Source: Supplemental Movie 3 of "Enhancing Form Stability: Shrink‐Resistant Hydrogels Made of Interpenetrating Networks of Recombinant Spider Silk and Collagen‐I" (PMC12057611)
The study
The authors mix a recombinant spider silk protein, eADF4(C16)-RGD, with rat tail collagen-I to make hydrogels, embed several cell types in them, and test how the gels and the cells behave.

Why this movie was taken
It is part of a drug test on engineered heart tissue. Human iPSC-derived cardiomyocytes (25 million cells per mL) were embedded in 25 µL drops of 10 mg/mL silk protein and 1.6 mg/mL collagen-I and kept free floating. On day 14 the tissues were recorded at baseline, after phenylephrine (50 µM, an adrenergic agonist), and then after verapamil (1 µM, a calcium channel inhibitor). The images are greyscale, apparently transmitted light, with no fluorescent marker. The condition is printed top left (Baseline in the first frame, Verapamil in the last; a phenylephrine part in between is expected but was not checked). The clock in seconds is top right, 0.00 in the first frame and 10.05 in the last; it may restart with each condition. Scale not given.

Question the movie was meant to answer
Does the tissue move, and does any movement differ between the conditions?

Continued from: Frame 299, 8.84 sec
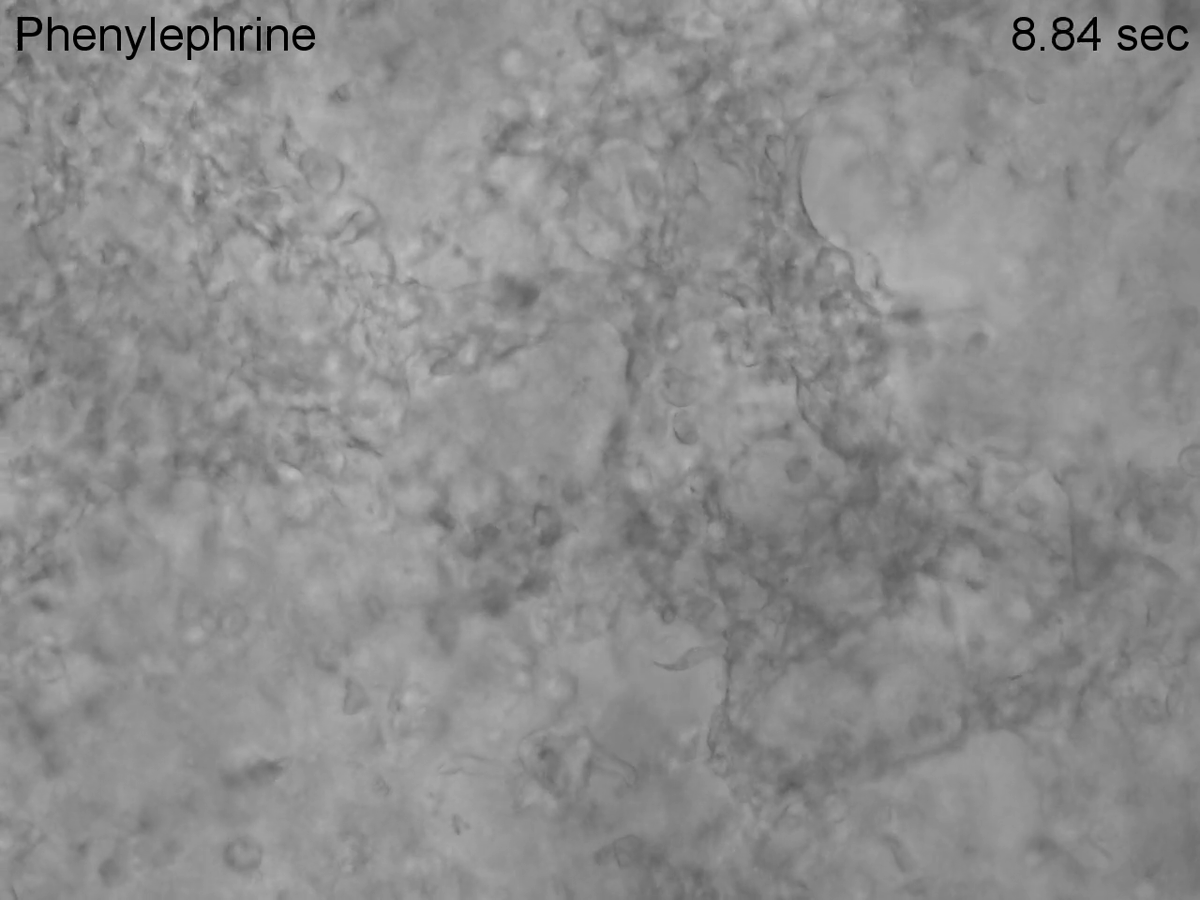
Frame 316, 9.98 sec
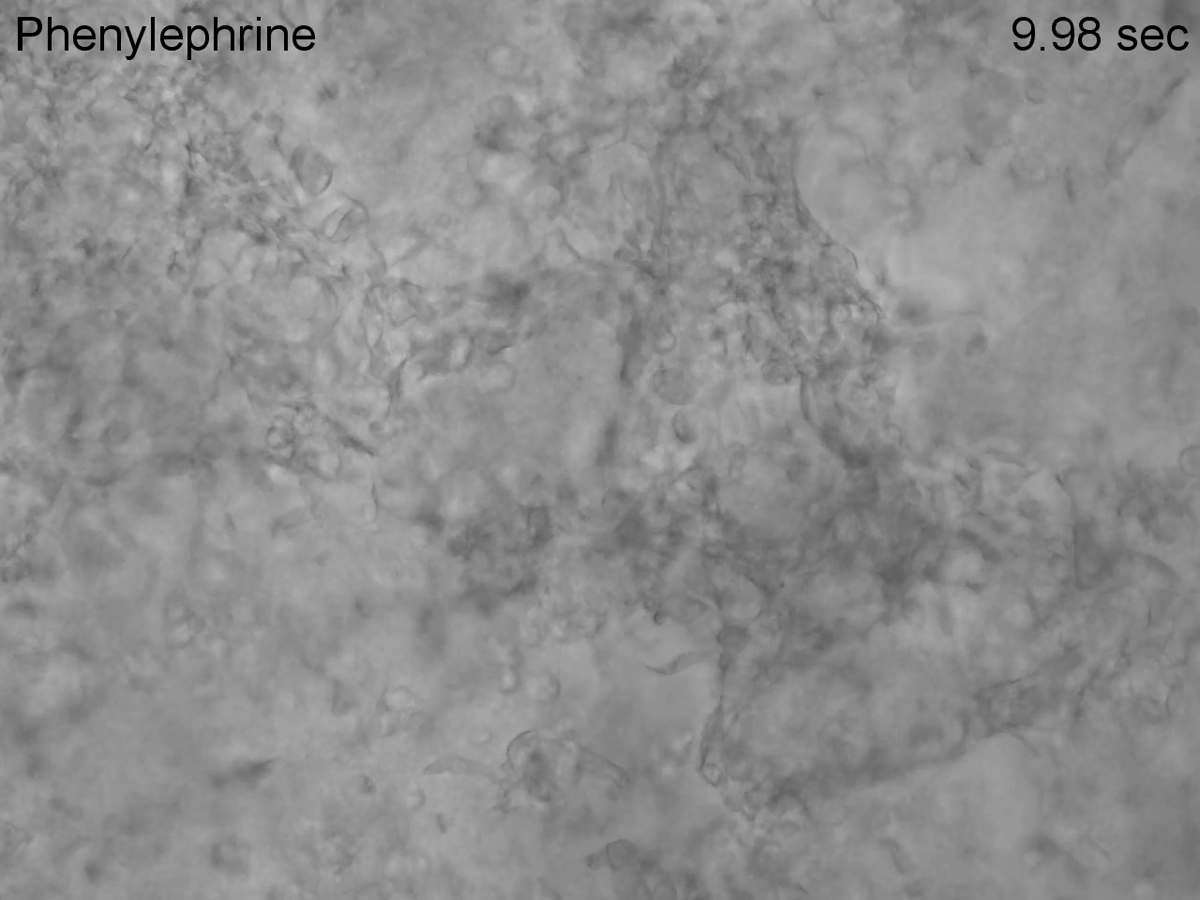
The cardiomyocytes finish relaxing from their fifth beat and then rest. More than four-fifths of the recoil is over by 9.04 seconds: the dense cluster has moved back away from the central strands, and rounded cells at its lower margin have regained their resting focus. Slow settling follows to about 9.6, and the network then holds still through 9.98. Falling calcium has probably released the cross-bridges, with viscous gel and cells accounting for the slow tail.

Onset through near-complete recoil takes about 0.9 to 1.0 seconds, leaving roughly the same again of a 1.9-second cycle for rest. At this pace, calcium clearance and mechanical recoil therefore have time to finish, and the next beat probably waits on slow drift of the pacemaker cells toward threshold. It would be due at about 10.0 to 10.2 seconds, so the stillness here is no missed beat.

Five contractions are now evident in about 10 seconds, against two at baseline, although in another region of tissue.

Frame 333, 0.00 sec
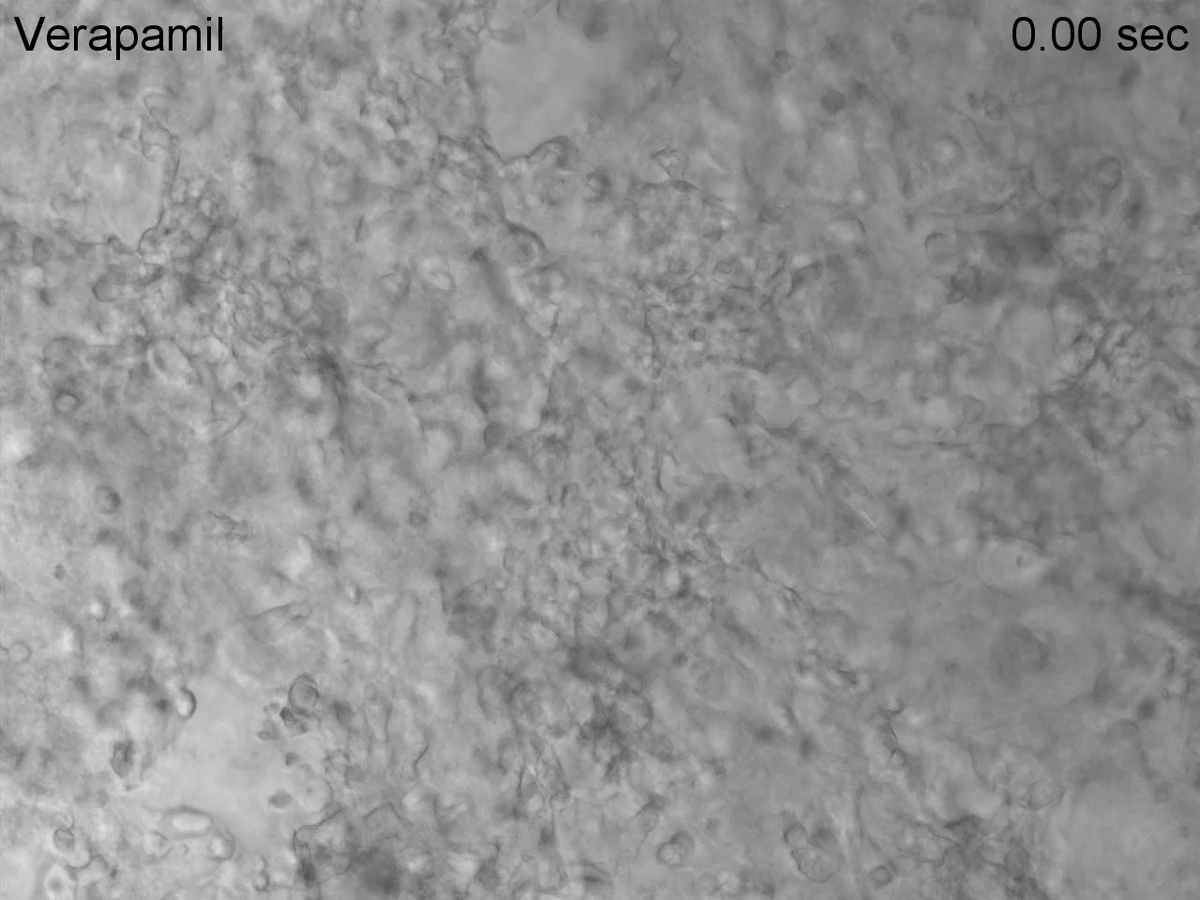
The verapamil recording returns to the tissue filmed at baseline: the two gel pockets, the loose rounded cells beside the larger one and the dense clusters between them can all be recognised, shifted almost uniformly by about a fifth of the field. None of the phenylephrine landmarks is present. Cells here therefore serve as their own comparison, because they beat before the drugs.

The spacing of these landmarks lies within about 1% of the resting baseline shape, whereas each baseline beat compressed this field by about 4% along its main direction. The cardiomyocytes are therefore at or near their relaxed length, neither mid-contraction nor held in contracture.

A single frame cannot show whether they have stopped. Verapamil blocks L-type channels more strongly when they open often, so it should shrink the calcium entry that triggers sarcoplasmic reticulum release. At 1 µM it abolished measurable contraction in some iPSC-cardiomyocyte platforms (PMC7357169), yet in a printed tissue it cut the calcium transient while the beat rate rose (PMC10693443). Firing could thus continue with too little calcium to move the gel. Whether phenylephrine was washed out is not stated. A stop would need a pause clearly longer than the baseline cycles of over 4 seconds.

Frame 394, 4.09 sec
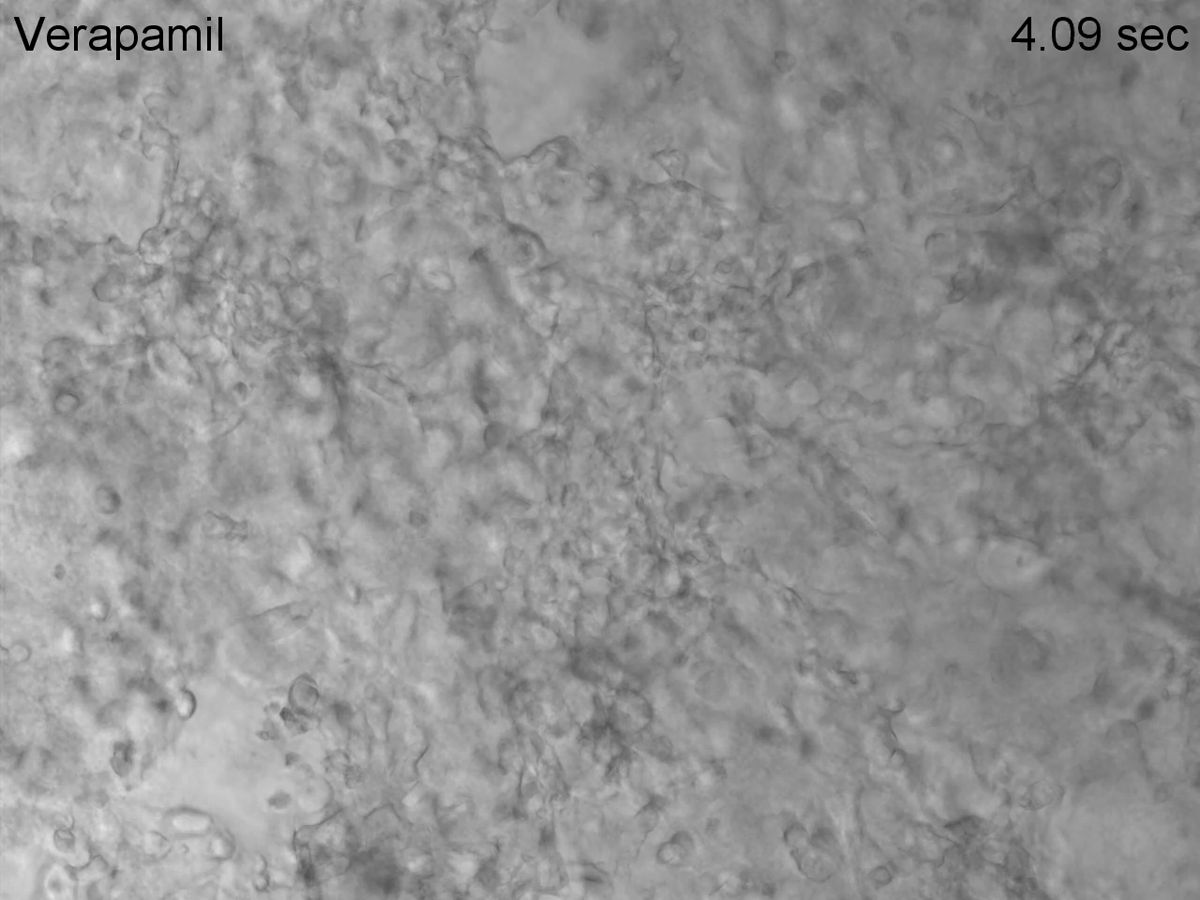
The cardiomyocytes show no contraction for about 4.1 seconds with verapamil. Clusters, strands and even the rounded bodies at the pocket edges, which should be carried along by any pull on the gel, keep their positions and focus; any movement is less than about 1% of a baseline beat. At the phenylephrine pace two beats would have been due, so beating at roughly 30 per minute is absent here.

This fits L-type channel block: too little calcium enters to trigger release from the sarcoplasmic reticulum, so few cross-bridges form. Blocked channels may also keep pacemaker cells from firing, since in immature iPSC-derived cells the upstroke can depend partly on calcium current. Motion cannot separate these possibilities. The steady shape, with no held contraction or later recoil, suggests relaxed cells.

The pause only just reaches the first baseline cycle of about 4.1 seconds and falls short of the second, so a slow rhythm is not yet excluded. These same cells beat before the drugs, so a region that never contracted is not the explanation, although damage since then could be.

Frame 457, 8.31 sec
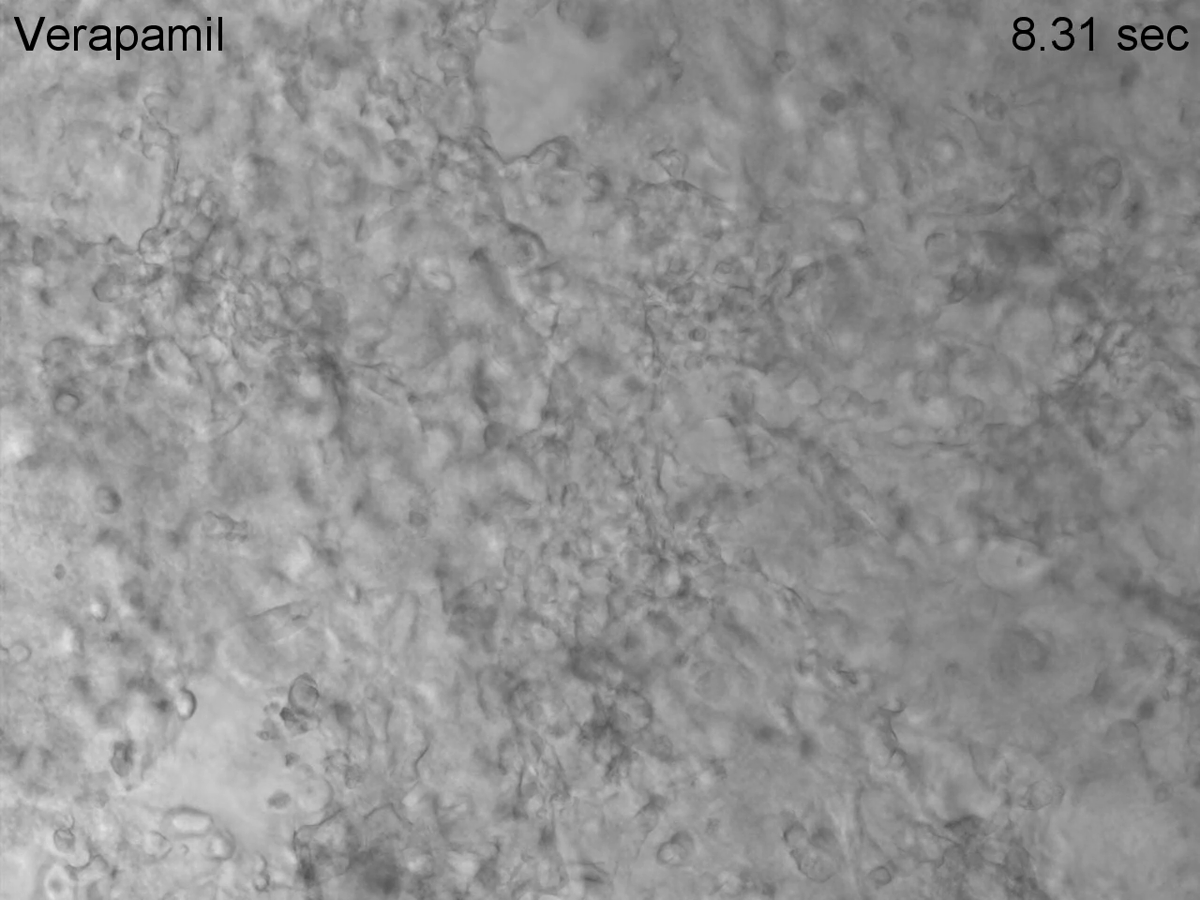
The cardiomyocytes remain mechanically quiet with verapamil, now for 8.3 seconds. The clusters, strands and loose rounded bodies keep both position and focus from 4.09 to 8.31 seconds, with no shift above about 1% of a baseline beat. The whole quiet stretch spans nearly two baseline cycles and more than four phenylephrine cycles. Beats as large and as frequent as those in this same tissue at baseline are therefore absent.

L-type channel block probably keeps calcium entry too small to trigger effective release and cross-bridge force, or stops firing altogether. Phenylephrine, if still present, is not restoring visible beating. The unchanged spacing argues against contracture or gel creep; the cells probably sit at low calcium with relaxed sarcomeres. Without a washout, reversible block cannot be separated from damage or run-down since the baseline recording, and calcium signals too weak to move the gel would leave no trace here.

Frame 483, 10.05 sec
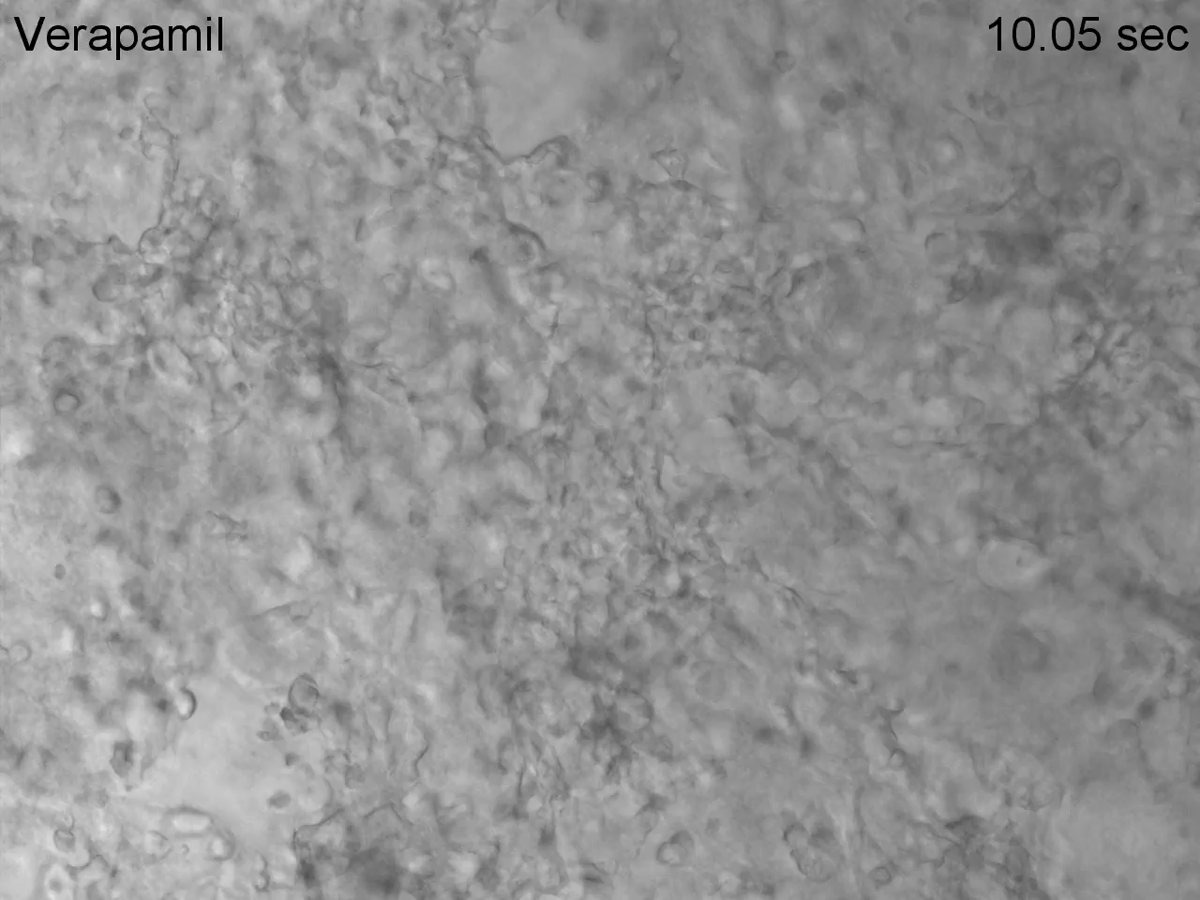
The cardiomyocytes stay mechanically quiet to the end of the verapamil recording. From 8.31 to 10.05 seconds the clusters, strands and loose rounded bodies keep their positions and focus, with no movement above about 1% of a baseline beat. The tissue also keeps its relaxed spacing, with no late contracture.

No beat occurs across about 10 seconds, against two in the same tissue at baseline and five in the phenylephrine region. L-type channel block probably explains the stop, either by starving calcium-triggered release or by silencing the pacemaker cells; simultaneous voltage and calcium recordings would separate these. The distinction matters, because blocked cells that still fire would resume pulling as soon as calcium entry recovered, whereas silent ones would first need a pacemaker. A rhythm slower than one beat per 10 seconds, or twitches too weak to move the gel, remain possible. Damage since baseline could also contribute, and recovery after washout is not shown.

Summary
The cardiomyocytes work as a coupled contractile network. In such cells generally, spontaneous action potentials admit calcium through L-type channels, sarcoplasmic reticulum release amplifies it, and sarcomeres shorten. Here the force deforms cells and gel together.

At baseline the tissue contracted twice, starting near 1.3 and 5.3 seconds. Each pull took almost a second, began to recoil about a second after onset and recovered its shape. With phenylephrine it contracted five times, starting near 0.6, 2.4, 4.3, 6.3 and 8.2 seconds. These beats shortened in about 0.4 seconds and began to recoil about 0.5 seconds after onset, probably as calcium fell and stretched gel pulled back. With verapamil there was no contraction through 10.05 seconds.

The verapamil recording shows the baseline tissue again, shifted by about a fifth of the field. Tissue that beat at baseline is therefore quiet there, at its resting spacing. Only the phenylephrine field is unmatched.

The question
Yes, the tissue moves, and its movement differs between conditions. It beat at about 15 per minute or slightly less at baseline (one interval of 4.1 seconds, then none for at least 4.7), at about 32 with phenylephrine (four intervals of 1.8–2.0 seconds), and not at all with verapamil (0.00–10.05), where any motion stayed below about 1% of a baseline beat.

The movie answers clearly that movement occurs and partly how the drugs act. A region that never beat cannot explain the verapamil stillness; damage since baseline still could. Faster beating fits adrenergic stimulation, but the region differs, baseline gives one complete interval, and there is no vehicle control or washout. An unlabelled companion recording beats at about 25 per minute, so pace may also vary between preparations. Force cannot be compared.

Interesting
1. The quiet verapamil tissue matches resting baseline spacing within about 1%, while each baseline beat compressed the field by about 4%. Resting cardiomyocytes may therefore hold little calcium-dependent tension, and the gel may resist creep across repeated beats. Confidence: high for preserved shape, low for tone. Test: map strain in one registered field, then relax sarcomeres with blebbistatin.

2. Phenylephrine beats were about half as long as baseline beats (0.5 against 0.9 seconds at half height), yet recoil took about 0.5 seconds in both. Tissue still relaxed fully and rested about 0.8–1.0 seconds, against at least 2.5 at baseline. A shorter pause thus explains most of the faster pace, and a shorter activation phase the rest; no speeding of relaxation is evident. Confidence: high for timing, low for mechanism or drug cause. Test: record voltage and calcium in one region, paced and unpaced, with vehicle, prazosin, propranolol or ivabradine.

3. Displacement was uneven but followed a repeated path. Cells by the gel-rich margin at baseline moved about twice as far as the far side; under phenylephrine the dense cluster and its loose neighbours moved while the far side stayed almost fixed. Local stiffness, anchorage or cell density may steer force. Confidence: high for the gradient, low for cause. Test: combine strain maps with calcium imaging, local indentation, and gels lacking RGD.

